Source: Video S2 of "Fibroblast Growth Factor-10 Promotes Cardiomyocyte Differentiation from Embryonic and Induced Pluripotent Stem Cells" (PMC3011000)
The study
The authors grow mouse embryonic stem cells as embryoid bodies (hanging drops, then suspension culture), add or block fibroblast growth factors, mainly FGF-10, and test what this does to differentiation into heart muscle cells.

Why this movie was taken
It is the untreated control, filmed in fluorescence. Video S1 is the bright-field control; Videos S3 and S4 are the bright-field and fluorescence movies of embryoid bodies given 100 ng/ml FGF-10. The cells are the CGR8 mouse line carrying EGFP under the cardiac-specific alpha-myosin heavy chain promoter, so green marks cells in which this cardiac promoter is active; cells without EGFP are not labelled. Single panel, one colour, 21 frames, described as real-time imaging. The day of differentiation, frame interval, clip duration and scale are not given, and it is not stated whether Video S1 shows the same field.

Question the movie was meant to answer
Do the EGFP-positive cells in untreated embryoid bodies move during the clip, and if so, how, where, and how alike in timing are different cells?

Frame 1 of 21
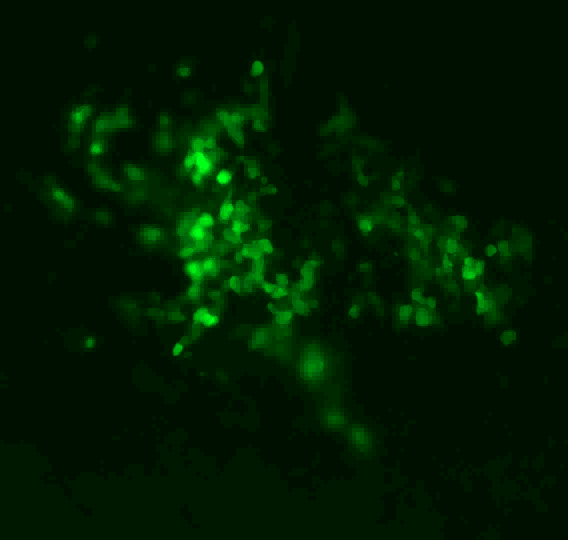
These embryoid bodies are balls of differentiating mouse embryonic stem cells in which some cells have become cardiomyocytes without added FGF-10. Those cells have switched on the alpha-myosin heavy chain promoter, so EGFP reports cardiac commitment, not contraction or calcium. The unlabelled cells around them, which may include other lineages and cardiac precursors not yet expressing the promoter, are invisible here but probably tether and load the cardiomyocytes mechanically.

In other stem-cell-derived cardiomyocytes, spontaneous depolarisation admits calcium, calcium releases more from the sarcoplasmic reticulum, and myosin pulls on actin until calcium is cleared. Gap junctions pass the depolarisation on, so coupled cells shorten almost together. The movie tests whether these cells move, and whether separate groups share one rhythm.

At this moment the reporter-positive cells form a patchy network: a dense, branching main cluster, a dimmer second group across a gap with little EGFP, and scattered single cells and short strands at the edges. Brightness differs from cell to cell, probably reflecting promoter activity and EGFP accumulation, though cells out of focus also look dim. Many cells are rounded, a few elongated, and sarcomeres cannot be resolved. One frame cannot show whether the tissue is relaxed or contracted, nor whether the two groups are electrically joined through unlabelled cells.

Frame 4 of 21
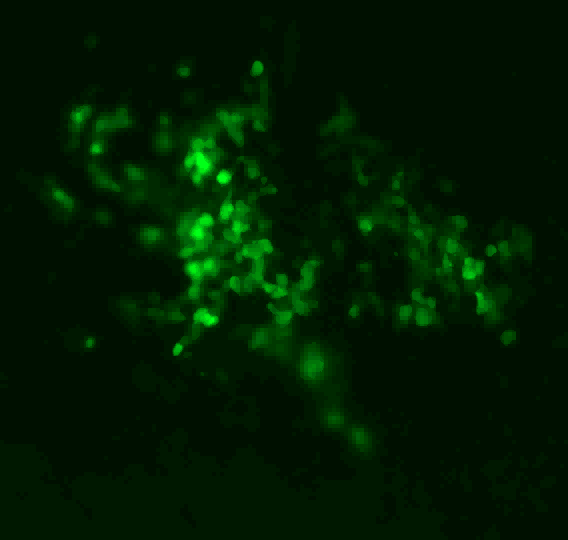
The cardiomyocytes stay mechanically quiet through these four frames. Neither the main cluster nor the dimmer second group shortens, shifts or twists, and the isolated cells at the edges keep their places and distances from their neighbours. If any of these cells beat, this is most simply a rest phase, when cytosolic calcium is low and few myosin heads pull on actin. A network that is not beating, or one shortening too little to resolve, would look the same, and without the frame interval I cannot turn four still frames into a pause of known length.

EGFP brightness also holds steady, as expected for a long-lived protein whose level reports promoter activity over hours rather than calcium from beat to beat. The stillness gives a useful resting reference: the field is not drifting, so a later coordinated displacement that reverses would point to contraction.

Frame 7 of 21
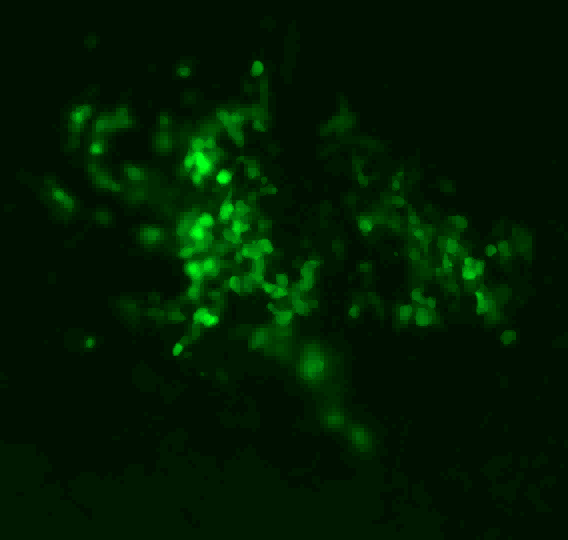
The cardiomyocytes remain mechanically quiet. From frame 4 to frame 7, the main cluster, the dimmer second group and the strand of out-of-focus cells trailing from the main cluster all keep their shape, spacing and EGFP brightness, with no displacement that builds and then reverses.

The stillness now spans seven frames and includes single cells at the edges, which probably carry less mechanical load than cells inside the cluster, so heavy tethering alone is a less convincing reason for the lack of movement. A long diastolic pause, cells that express the promoter but lack a working pacemaker or mature myofibrils, and shortening too small to resolve all remain possible. Promoter activity alone cannot separate them, because myosin heavy chain transcription can begin before a cell contracts.

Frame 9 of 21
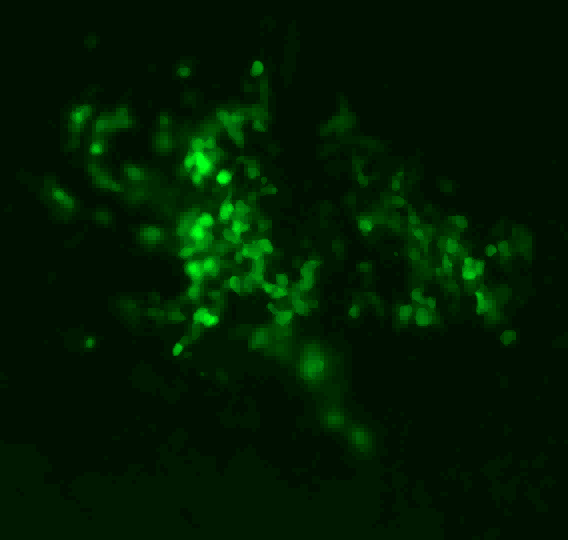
The cardiomyocytes rest through frame 8, and at frame 9 part of the main cluster probably begins to shorten. The change is slight, but several cells move together: the blurred neighbour beside the cluster steps inward by about a fiftieth of its width, the cells in the middle of the cluster edge toward the upper knot, and the round cell below the knot edges toward the middle. The lower branch has hardly moved. Cells closing on one another from different sides suggest a pull between them, probably myosin engaging actin as cytosolic calcium starts to rise, and not drift of the whole field.

The second group and the far single cells stay in place, and EGFP brightness is unchanged, so promoter output gives no information on this timescale. If the movement grows and then reverses, the preceding eight quiet frames were a pause between beats, as happens in slow or irregular stem-cell-derived pacemakers. A movement this small could still be a passing fluctuation, and one group moving while the other is still does not yet show that they are uncoupled.

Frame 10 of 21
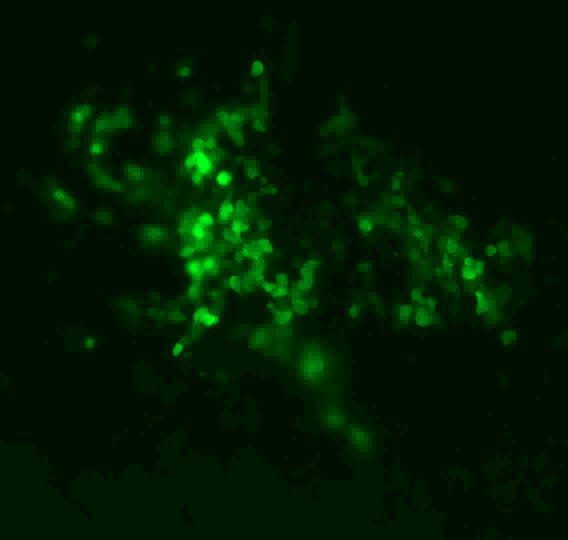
The main cluster contracts here, continuing the slight inward movement of frame 9 after eight still frames. The blurred cell beside the cluster has moved inward by about a seventh of its width, the round cell below the upper knot shifts toward the cells beneath it by about a fifteenth of its width, the middle cells move up toward it, the knot shifts a smaller distance toward the round cell's side, and the lower branch is drawn up. Dim cells beyond the blurred neighbour also move toward the cluster. These cells converge on a zone between the knot and the middle of the cluster, while the second group and the far single cells hold position, so stage drift or a focus shift is an unlikely cause.

The likely cause is a rise in cytosolic calcium that engages myosin in some of these cells. Their pull would pass through cell contacts and matrix, so the blurred cell and the dim cells beyond it may be dragged without shortening themselves. A return to the resting layout would complete the case for a beat.

If it is a beat, the quiet frames were at least partly a pause between beats in this cluster. The second group's stillness could mean delay, an independent rhythm or no contraction.

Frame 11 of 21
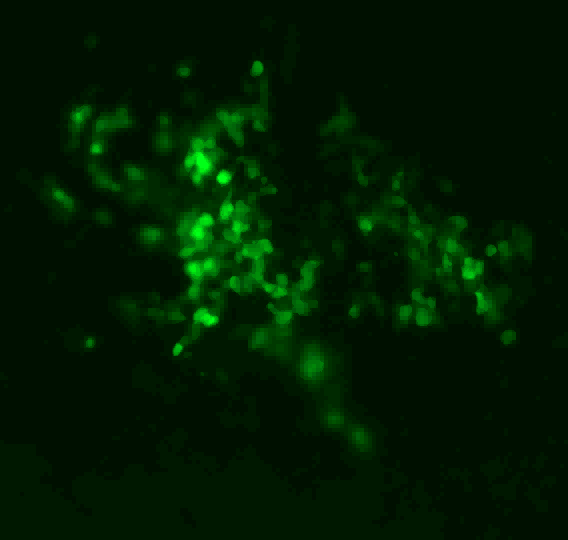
The main cluster relaxes, completing a beat. The blurred neighbour moves back outward and the round cell below the upper knot returns upward, so that the thin strand beneath it becomes distinct again; about four fifths of the shortening is undone in one frame. This fits calcium being pumped back into the sarcoplasmic reticulum and out of the cell, so myosin releases actin and stretched contacts and matrix recoil. The dim cells beyond the blurred neighbour are already fully back, while the knot and the lower branch keep about a quarter of their displacement, so the cluster does not relax quite as one unit.

The second group now moves for the first time. Its central cells shift slightly together and its cell nearest the main cluster shifts too, by only about a fiftieth of a cell width. This happens as the main cluster lets go and was absent at its peak shortening, so simple passive dragging by that cluster is a poor explanation. The second group probably made a faint contraction of its own about one frame later. That could be slow conduction through unlabelled or sparsely coupled cells, or an independent rhythm that happened to fall here. A single event cannot separate these.

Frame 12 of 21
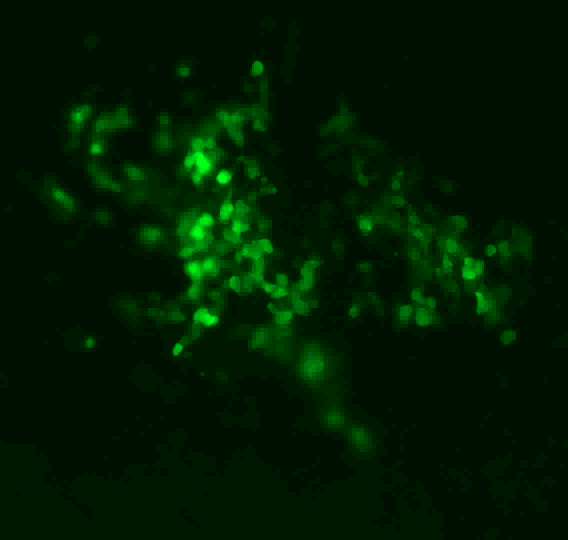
The main cluster settles close to its resting layout, with only a small remaining recoil and no new shortening. The upper knot, the round cell below it, the thin strand beneath that cell and the blurred neighbour are all within about a tenth of the beat's displacement from rest. This is what elastic tissue should do once calcium has fallen and myosin has let go of actin.

The second group also recoils: the small shift it made at frame 11 has fallen to about a third. That return makes a brief contraction more likely than a lasting rearrangement of its cells, although the movement is very small. Its recoil trails that of the main cluster by about one frame, as its movement did. In other mouse embryonic stem-cell-derived cardiac cultures, gap junctions are small and irregular and impulses spread slowly (PMC2902505), so delayed conduction between the groups is plausible. An independent pacemaker in the second group would look the same after one beat.

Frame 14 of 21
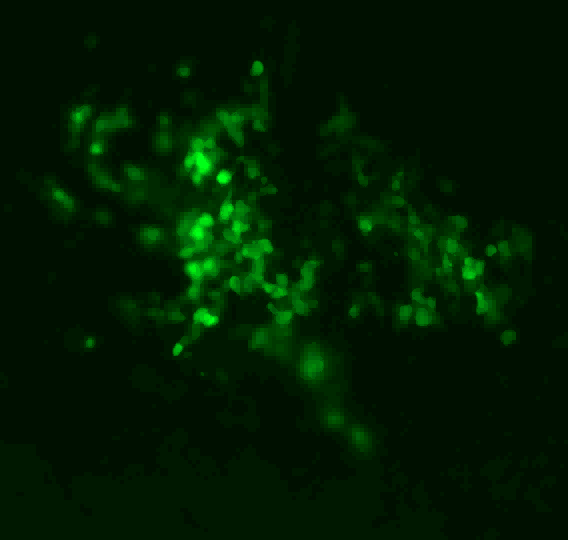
The main cluster stays relaxed, with no second beat from frame 12 to frame 14. The upper knot, the round cell below it and the blurred neighbour finish the last trace of recoil and keep their places, as do the out-of-focus cells trailing from the cluster. The second group completes its small return and is then still, and EGFP is steady.

This rest is expected between beats. Eight quiet frames preceded the onset at frame 9, so a regular pacemaker would need at least about nine frames between beats, and the next onset would fall near frame 18 or later. In such cells the membrane would probably be depolarising slowly toward threshold while cytosolic calcium stays low, but EGFP cannot report either. The same stillness would follow a single irregular beat, so this interval does not separate a rhythm from an isolated event. It does show that the cells went back to their former places, which argues against migration.

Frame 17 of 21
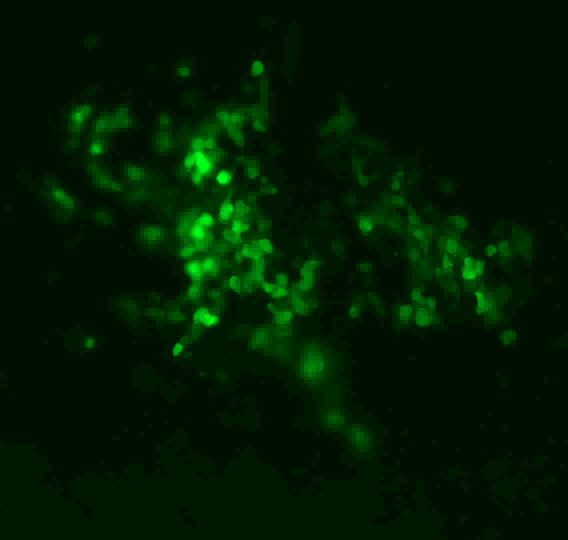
The main cluster rests through frame 16 and begins a second contraction at frame 17. The blurred neighbour steps inward again, the middle cells edge toward the upper knot, the round cell below the knot edges down toward them, and dim cells beyond the blurred neighbour follow. The directions match those of the beat at frame 10, and the movement has reached about a third of that beat's size, so frame 17 probably catches the tissue partway through shortening, with calcium rising and myosin engaging.

The cells are not equally far along. The blurred neighbour, the dim cells beyond it and the middle of the cluster have made roughly two fifths of their movement, the round cell somewhat less, and the upper knot and lower branch only about a fifth. These last two also relaxed late at frame 11. A spread of activation through weakly coupled cells would produce this order, but slack in contacts and matrix taken up late would too.

This onset comes eight frames after the one at frame 9, a little sooner than the minimum for a regular rhythm. The second group is still, and EGFP is steady.

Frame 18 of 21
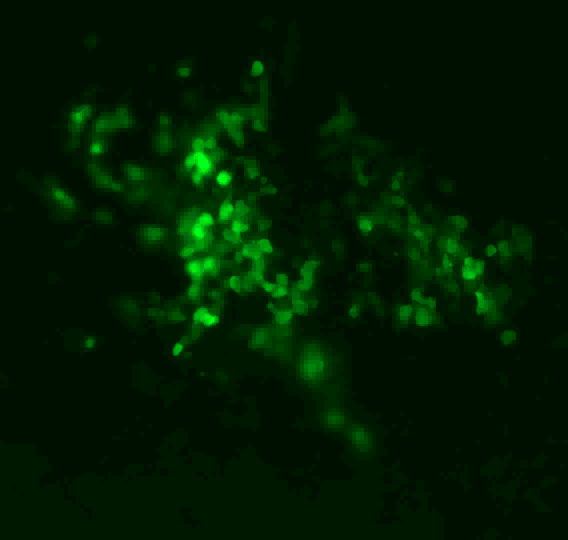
The main cluster completes the shortening it began at frame 17, repeating the layout of frame 10. The blurred neighbour has moved inward by about a tenth of its width, the round cell below the upper knot shifts toward the cells beneath it, the middle cells rise toward it, and the knot and lower branch, which lagged one frame ago, have caught up. The same cells moving in the same directions by nearly the same amount show that this is a recurrent contraction, probably driven each time by a calcium rise that lets myosin pull on actin. The blurred cell may still be dragged passively.

The two contractions peak eight frames apart. A strict eight-frame rhythm would also put a peak near frame 2, where the tissue was still, so the pacemaker is probably irregular unless that beat fell between frames.

The second group shows no resolvable movement at this peak, as at the peak of frame 10, so the main cluster's pull does not drag it visibly. Whether it moves one frame later, as it did at frame 11, remains to be seen.

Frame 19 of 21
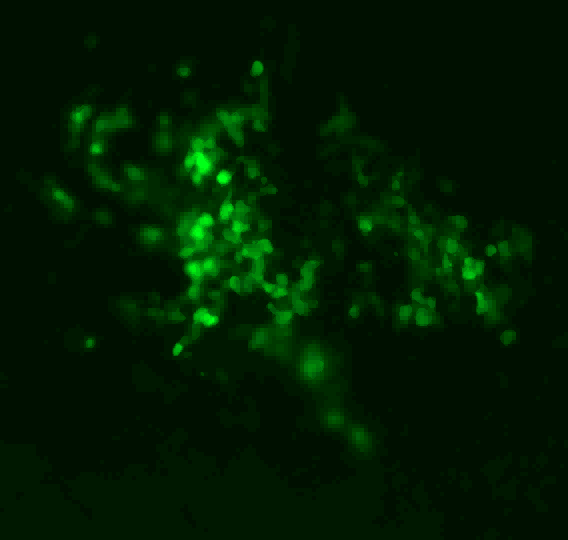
The main cluster relaxes, completing its second beat. The blurred neighbour moves back outward, the round cell below the upper knot lifts away from the cells beneath it, and the thin strand between them becomes distinct again, as at frame 11. Myosin is probably releasing actin as calcium is cleared, while stretched contacts and matrix recoil, perhaps carrying the blurred cell passively.

The recoil follows the same pattern as before. The blurred neighbour and the dim cells beyond it are nearly back at rest, while the upper knot and lower branch keep about a fifth of their displacement. The parts that were late to move at frame 17 are again late to return, so the cluster has a small, repeatable spread in timing of less than about one frame. Slow conduction or uneven stiffness could cause it, and movement alone cannot tell them apart. One eight-frame interval also cannot establish a regular rhythm.

The second group stays still, although it moved slightly at the matching moment of the first beat. It therefore does not follow every main-cluster beat at a fixed one-frame delay. Its earlier movement was either an independent beat or conduction that failed this time, unless a second response was too weak to see.

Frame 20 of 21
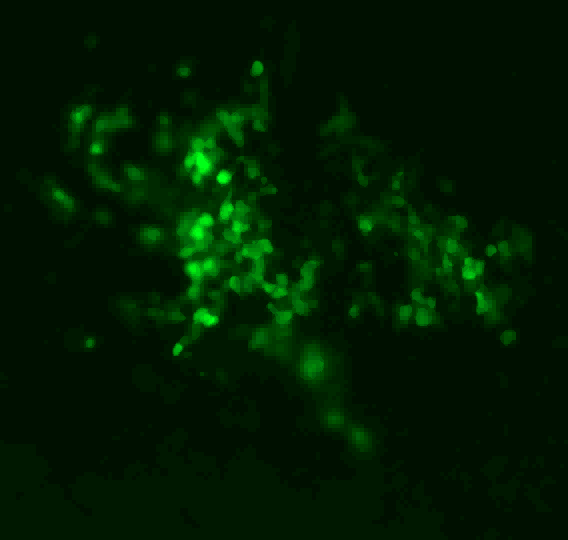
The main cluster is at rest again: the last trace of recoil after frame 19 is over, and its cells lie almost exactly where they did before the beat. The round cell below the upper knot, the thin strand beneath it and the blurred neighbour show no new shortening. The second beat has therefore followed the same course as the first: a pull that builds over two frames, a return in the next, then stillness. That repeat is what elastic tissue would do once calcium has fallen and myosin has released actin, and it leaves little sign of lasting cell migration or drift.

The second group shows no clear shortening two frames after this beat's peak. After the first beat it moved within one frame and was recoiling by the second, so a fixed conduction delay from the main cluster is now less likely. Intermittent conduction, an independent slower rhythm, or a response too weak to resolve all remain possible. EGFP stays steady and cannot decide between them.

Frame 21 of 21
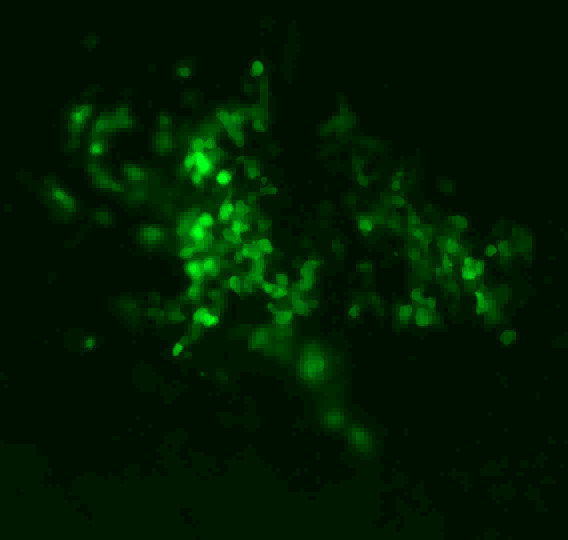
The main cluster appears to start a third contraction as the clip ends. From frame 20 to frame 21 the blurred neighbour steps inward again, the round cell below the upper knot edges down and the middle cells move up toward it, reaching about a third of a full beat, much as at frame 17. The blurred neighbour and middle are again ahead of the upper knot, which fits early shortening better than the end of a beat missed between frames, but the clip stops before the peak. Calcium is presumably rising again. This onset is only four frames after the last, against eight frames before that, so the rhythm is irregular at this sampling.

Overall, these untreated cardiomyocytes made two brief beats, peaking at frames 10 and 18, and probably began a third. Cells of the main cluster moved within about one frame of each other, with the knot and lower branch slightly late, as slow conduction or passive dragging could produce. The second group shortened faintly once, at frame 11, and did not clearly follow the later beats, so it is weak and loosely coupled or independent. Steady EGFP reports maintained cardiac identity, not calcium. Without the frame interval no beat rate follows, and this control alone says nothing about FGF-10.

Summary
Some cells in these untreated embryoid bodies became cardiomyocytes and switched on the alpha-myosin heavy chain promoter, so EGFP marks their identity, not their calcium or contraction. They form a dense main cluster, a dimmer second group and scattered cells, presumably held together by unlabelled tissue.

The cells were still from frames 1 to 8. The main cluster began to shorten at frame 9, peaked at frame 10, relaxed at frame 11 and then rested. The same movement began at frame 17, peaked at frame 18 and reversed at frame 19. At frame 21 the cluster was again about a third of the way into a contraction, probably a third beat cut off by the end of the clip. The second group made one faint movement at frame 11, just after the first main beat, and recoiled at frame 12.

This fits weak, recurrent beating. As known from other stem-cell-derived cardiomyocytes, a calcium rise lets myosin pull on actin, and calcium removal lets the tissue recoil. The return to the same layout argues against migration. EGFP stayed steady.

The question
Yes, some EGFP-positive cells move, in brief out-and-back beats at frames 9–11 and 17–19, with a probable third starting at frame 21. Frames 10 and 18, compared with frames 8 and 16, show the displacement. The main cluster and its close neighbours converge on a zone between the upper knot and the middle of the cluster; the largest step is about a seventh of a cell width. Most far single cells and the trailing cells stay still. Within the cluster, timing agrees to about one frame, but the knot and lower branch lag the middle and the blurred neighbour in both shortening and recoil. The second group moves by only about a fiftieth of a cell width, one frame after the first main peak, and does not clearly follow the second. Onsets eight and then four frames apart suggest an irregular rhythm, but beats could fall between frames, and without the frame interval no rate can be given.

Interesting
1. The second group expresses the promoter but moved only once, faintly, when the main cluster was already relaxing. It may have its own rhythm, or be reached by slow conduction that sometimes fails; in other mouse embryonic stem-cell-derived cardiac cultures gap junctions are irregular and impulses spread slowly (PMC2902505). Confidence is moderate that it moved and low about the cause. Calcium imaging, pacing and connexin-43 staining would separate these.

2. The pull converges inside the main cluster, and not all parts keep step. The blurred neighbour, the dim cells beyond it and the middle move first, while the upper knot and lower branch move late and return late, in both beats. Confidence is fairly high for the convergence and moderate for the order. Slow conduction or uneven stiffness could explain it. Faster imaging with calcium, or laser-cutting the contacts, would test this.

3. Brightness is a poor guide to movement: the dim blurred neighbour moves most, while bright cells in the middle move clearly and the bright upper knot moves less. Promoter output may therefore say little about force, although focus affects brightness and the neighbour may be passive. Confidence is low. Confocal EGFP measurements combined with single-cell force or shortening measurements would test it.

